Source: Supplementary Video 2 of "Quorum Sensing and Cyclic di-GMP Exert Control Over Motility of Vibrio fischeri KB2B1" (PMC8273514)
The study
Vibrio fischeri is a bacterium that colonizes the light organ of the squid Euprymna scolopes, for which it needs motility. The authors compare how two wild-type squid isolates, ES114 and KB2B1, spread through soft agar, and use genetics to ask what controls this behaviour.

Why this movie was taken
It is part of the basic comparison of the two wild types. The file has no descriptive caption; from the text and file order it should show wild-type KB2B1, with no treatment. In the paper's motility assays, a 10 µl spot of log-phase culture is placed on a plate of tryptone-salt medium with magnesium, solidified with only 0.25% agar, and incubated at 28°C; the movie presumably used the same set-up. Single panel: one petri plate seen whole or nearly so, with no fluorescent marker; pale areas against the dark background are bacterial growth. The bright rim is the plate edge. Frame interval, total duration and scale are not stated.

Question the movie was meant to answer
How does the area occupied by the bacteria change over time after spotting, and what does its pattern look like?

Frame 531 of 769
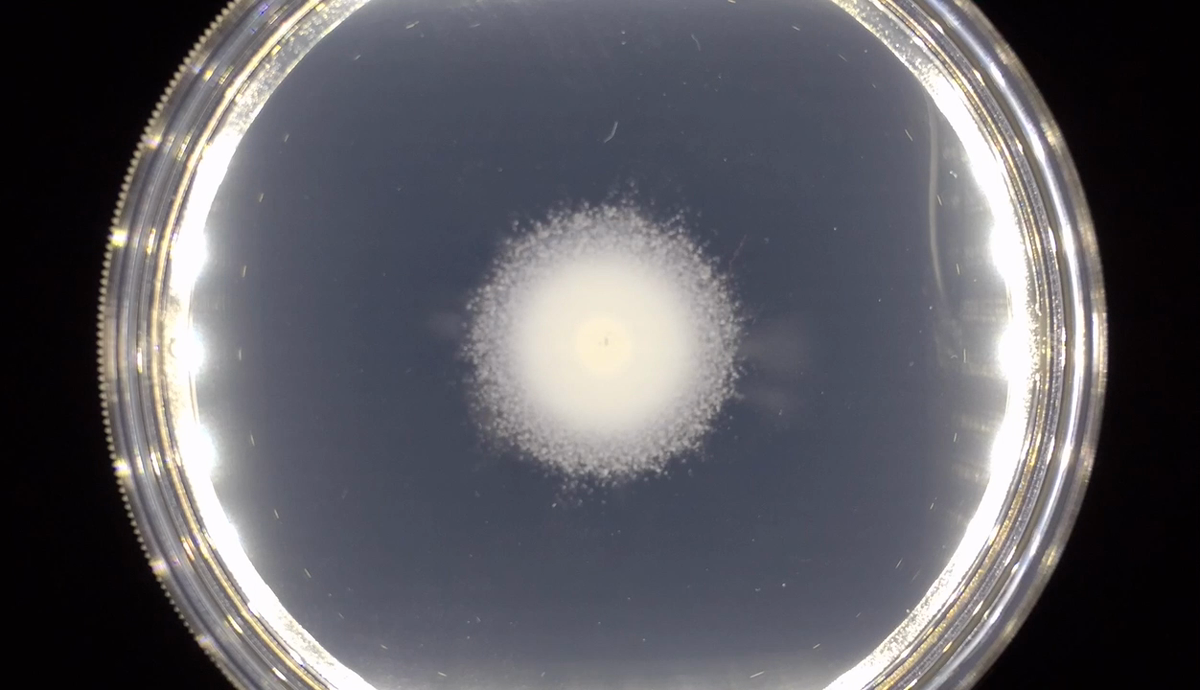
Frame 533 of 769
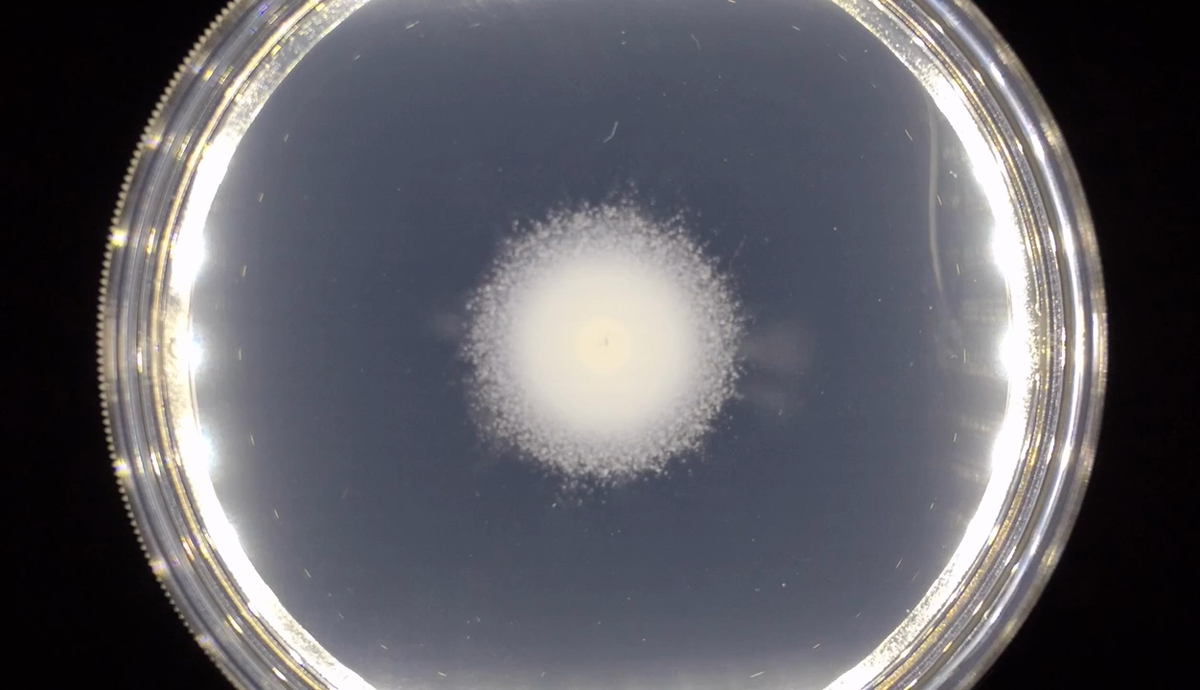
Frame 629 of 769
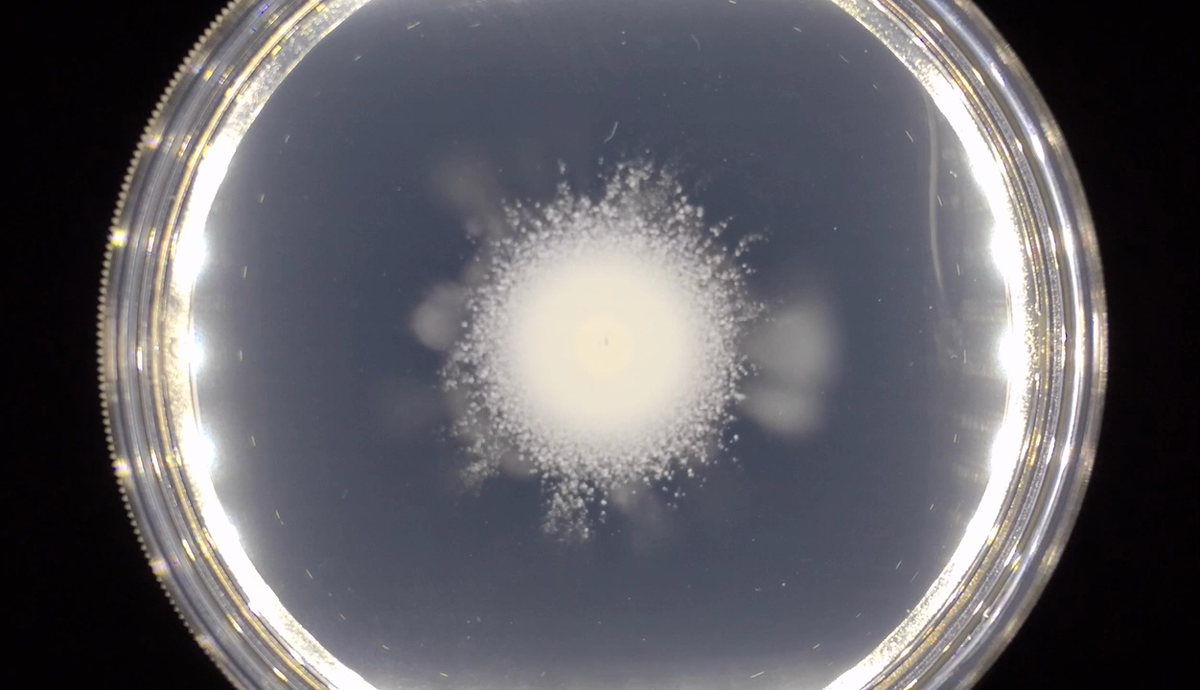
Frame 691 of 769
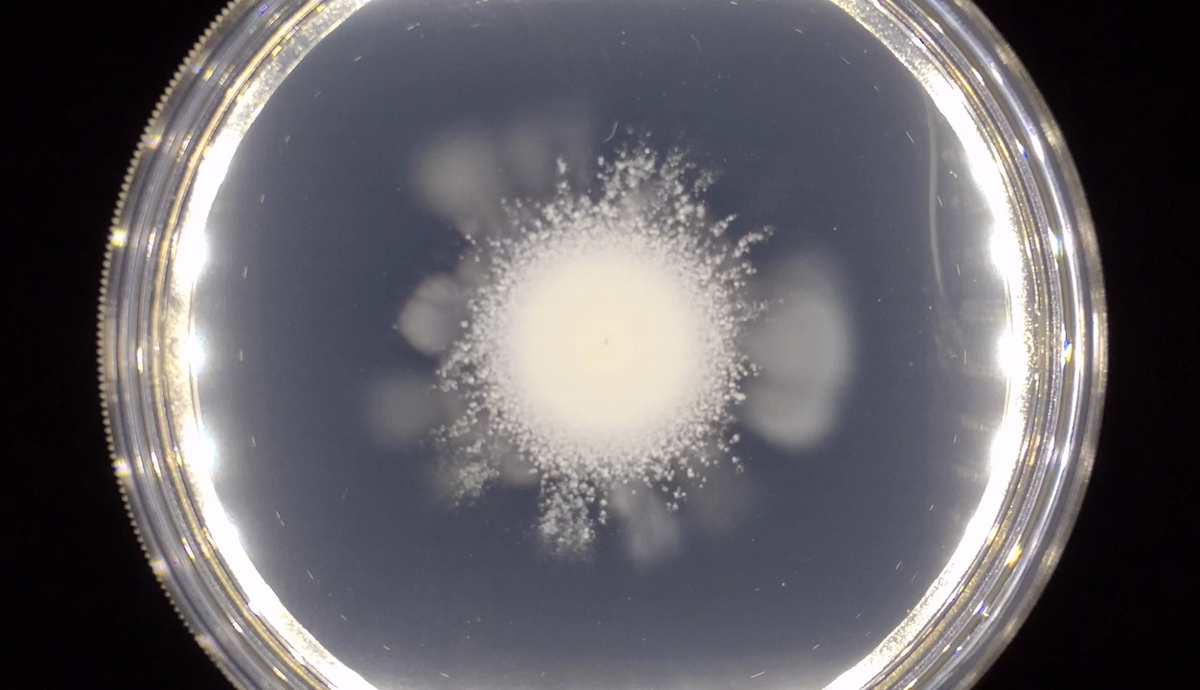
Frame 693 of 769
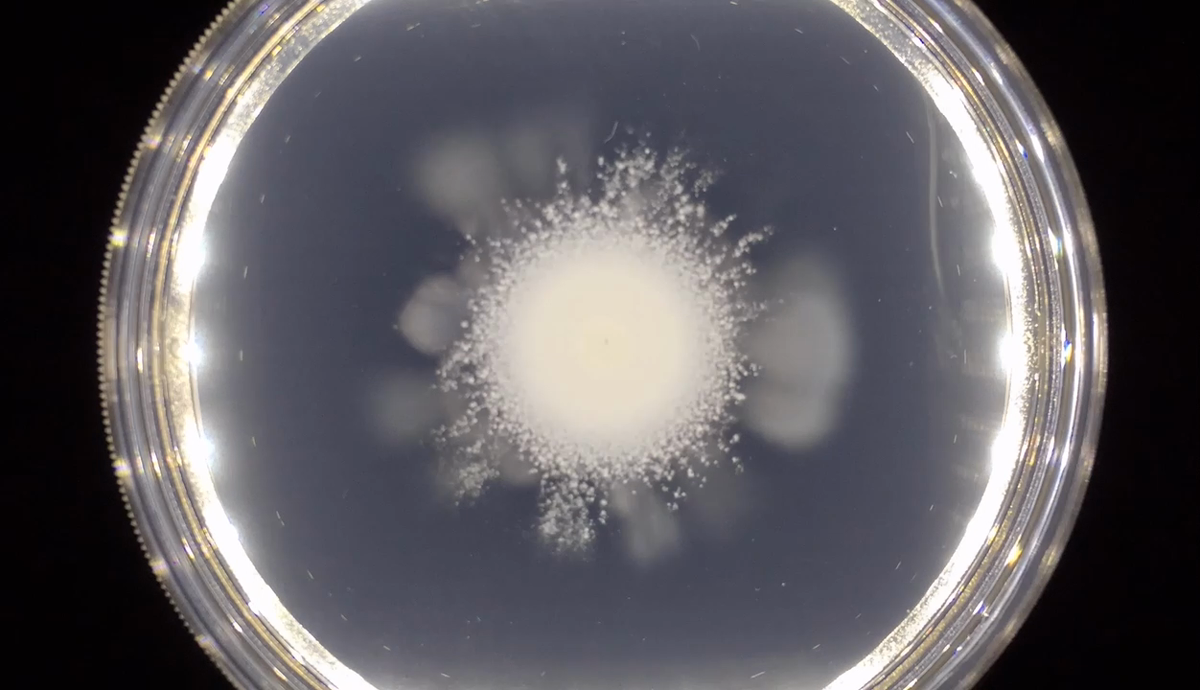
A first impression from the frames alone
Smooth fans escape a clustered edge at many separate sites and staggered times. Seen: once the front has broken into stationary grains, smooth, evenly turbid fans appear one after another (the pair from about frame 500, a faint new one as late as frame 769) and supply most of the later expansion. Most widen outward from a narrow base, as expected if each starts from a small founder group. Established: selection in soft agar commonly enriches motile variants. Inference: KB2B1 clustering may act as a self-imposed block that frequently reverts, by mutation or by reversible phase or cyclic-di-GMP switching. So many origins on one plate would suggest a high mutation supply, a large mutational target, or switching rather than rare mutation.

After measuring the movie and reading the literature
Motile mutant flares break out of stalled colony
A slow-spreading strain of the squid symbiont Vibrio fischeri forms a clumpy edge, and about eight to thirteen patches of bacteria, most of them smooth, then appear beyond it; the source paper already reports such flares and, on other plates, traced five of them to five different mutations.

No outgrowth on this plate was picked or sequenced, and there is one KB2B1 movie, so the cause rests on the paper's other plates. What the movie shows is clear. KB2B1 spreads as an even disc, its edge breaks into grains from about frame 460, and outgrowths then appear beyond it. I marked 13 sectors by hand; automatic counting gives 8 to 13. Three became detectable at frames 489-499, nine at 507-571 and one near 649. Nine of 13 stay smooth, three are grainy and one is unclear. Front unevenness rises from 1.5% to 11.6% of the radius, while the one ES114 plate stays at or below 2.1%. Smooth growth covers about 62% of the new area, or 48-73% depending on thresholds.

Several details differ from the first description. In 3 of 13 sectors the first visible haze peaks 50 px or more ahead of the edge, so for these the time of visibility is later than the time of escape; in eight there is no such sign. The clumped boundary keeps advancing at 0.17-0.19 px per frame, only slightly slower than before. Fans do not move clearly faster than the parent did earlier, which neither needs nor excludes mutation. I first read the grainy sectors as haze that later clumps, but two of three are already grainier than smooth fans at equal brightness.

The paper reports the puncta and flares, and labels flares in Figure 2E as suppressor mutants. Flare cells were taken one per plate, regrown and retested; five sequenced isolates carried five distinct mutations in four genes. That favours heritable mutation over reversible switching and a broad target. Figure 9C shows outgrowths on another KB2B1 plate. Supplementary Figures 1 and 2 could not be displayed.

The reader's inference that many origins suggest a high mutation supply, a large target or switching is only partly supported. Large target fits. A raised rate or switching is not required: published V. fischeri indel rates would give roughly 12-120 VF_1200 mutants in an assumed 1e8-1e9 divisions. That is an estimate without measured cell numbers.

Similar hypermotile zones are known in weakly motile E. coli. What is left as new is timing and counts on one plate, and an untested question: whether grainy outgrowths are partial suppressors or parent cells that travelled further. The observation is sound and its main explanation is published, hence the low score.

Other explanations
Reversible phase or c-di-GMP switching: predicts loss on passage. Against: picked isolates kept motility and carried mutations. Untested for any fan here; about 7%.
Elevated mutation rate in KB2B1: not required by the estimate, not excluded. It is compatible with the mutant explanation, so no separate share is given.
Gel, moisture or plate-position differences: ES114 in a similar view spreads evenly and Figure 2E flares differ in layout, but each is one plate; about 5%.
Exposure artefact: produced a false common onset at 531-537 before correction, but not the fans; under 1%.
Parent cells that dispersed ahead and became visible late: about 35% for the 3 grainy sectors, which re-form clumps; about 3% for smooth fans. Weak-effect mutants are the other option for grainy sectors. The movie cannot decide.

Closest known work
PMC8273514 (source, opened): same strain, assay and flares, with isolates and sequences. Left as new: only the timing and counts on one plate.
PMC8652233 (passages opened): weakly motile E. coli on soft agar gives swimming zones; two isolates from different zones were hypermotile, leading to clpX mutations; it cites earlier flhDC insertion cases. Same kind of event, different species and genes.
PMC5854121 (passages opened): V. fischeri mutation rates; no motility.
PMC4573307 (opening only): spontaneous suppressors of gacA-defective V. fischeri, selected on growth.
PMC3948606 (opening only): V. fischeri motility screen.

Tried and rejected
Onset from plain background offset: rejected; the 531/533 jump made seven sectors start together at 531-537.
Dating founders by calibrating turbidity on the inoculum: rejected; the spot is a refracting drop whose signal rose only about fourfold by frame 121.
Integrated-intensity doublings: inconsistent (11-34 frames), because fans overlap grains.
Fixed-threshold front speeds of 0.5-0.9 px/frame from frame 561: rejected; the threshold jumps from grain edge to detached haze. Late N100 and NE40 values (0.51, 0.45) were also set aside for unstable fronts.
My earlier comparison of front SD in raw pixels across movies of different size: corrected to percent of radius.
My earlier claim that grainy sectors turn from haze to grains: tested with texture at matched brightness. At mean 6-8 levels S260 is 2.9, N75 4.3 and SW222 1.6, against 0.5-1.0 in WSW198, N100 and S307. This speaks against it for S260 and N75, so I withdrew it.
My earlier '12-13 sectors': widened to 8-13 after automatic counting.

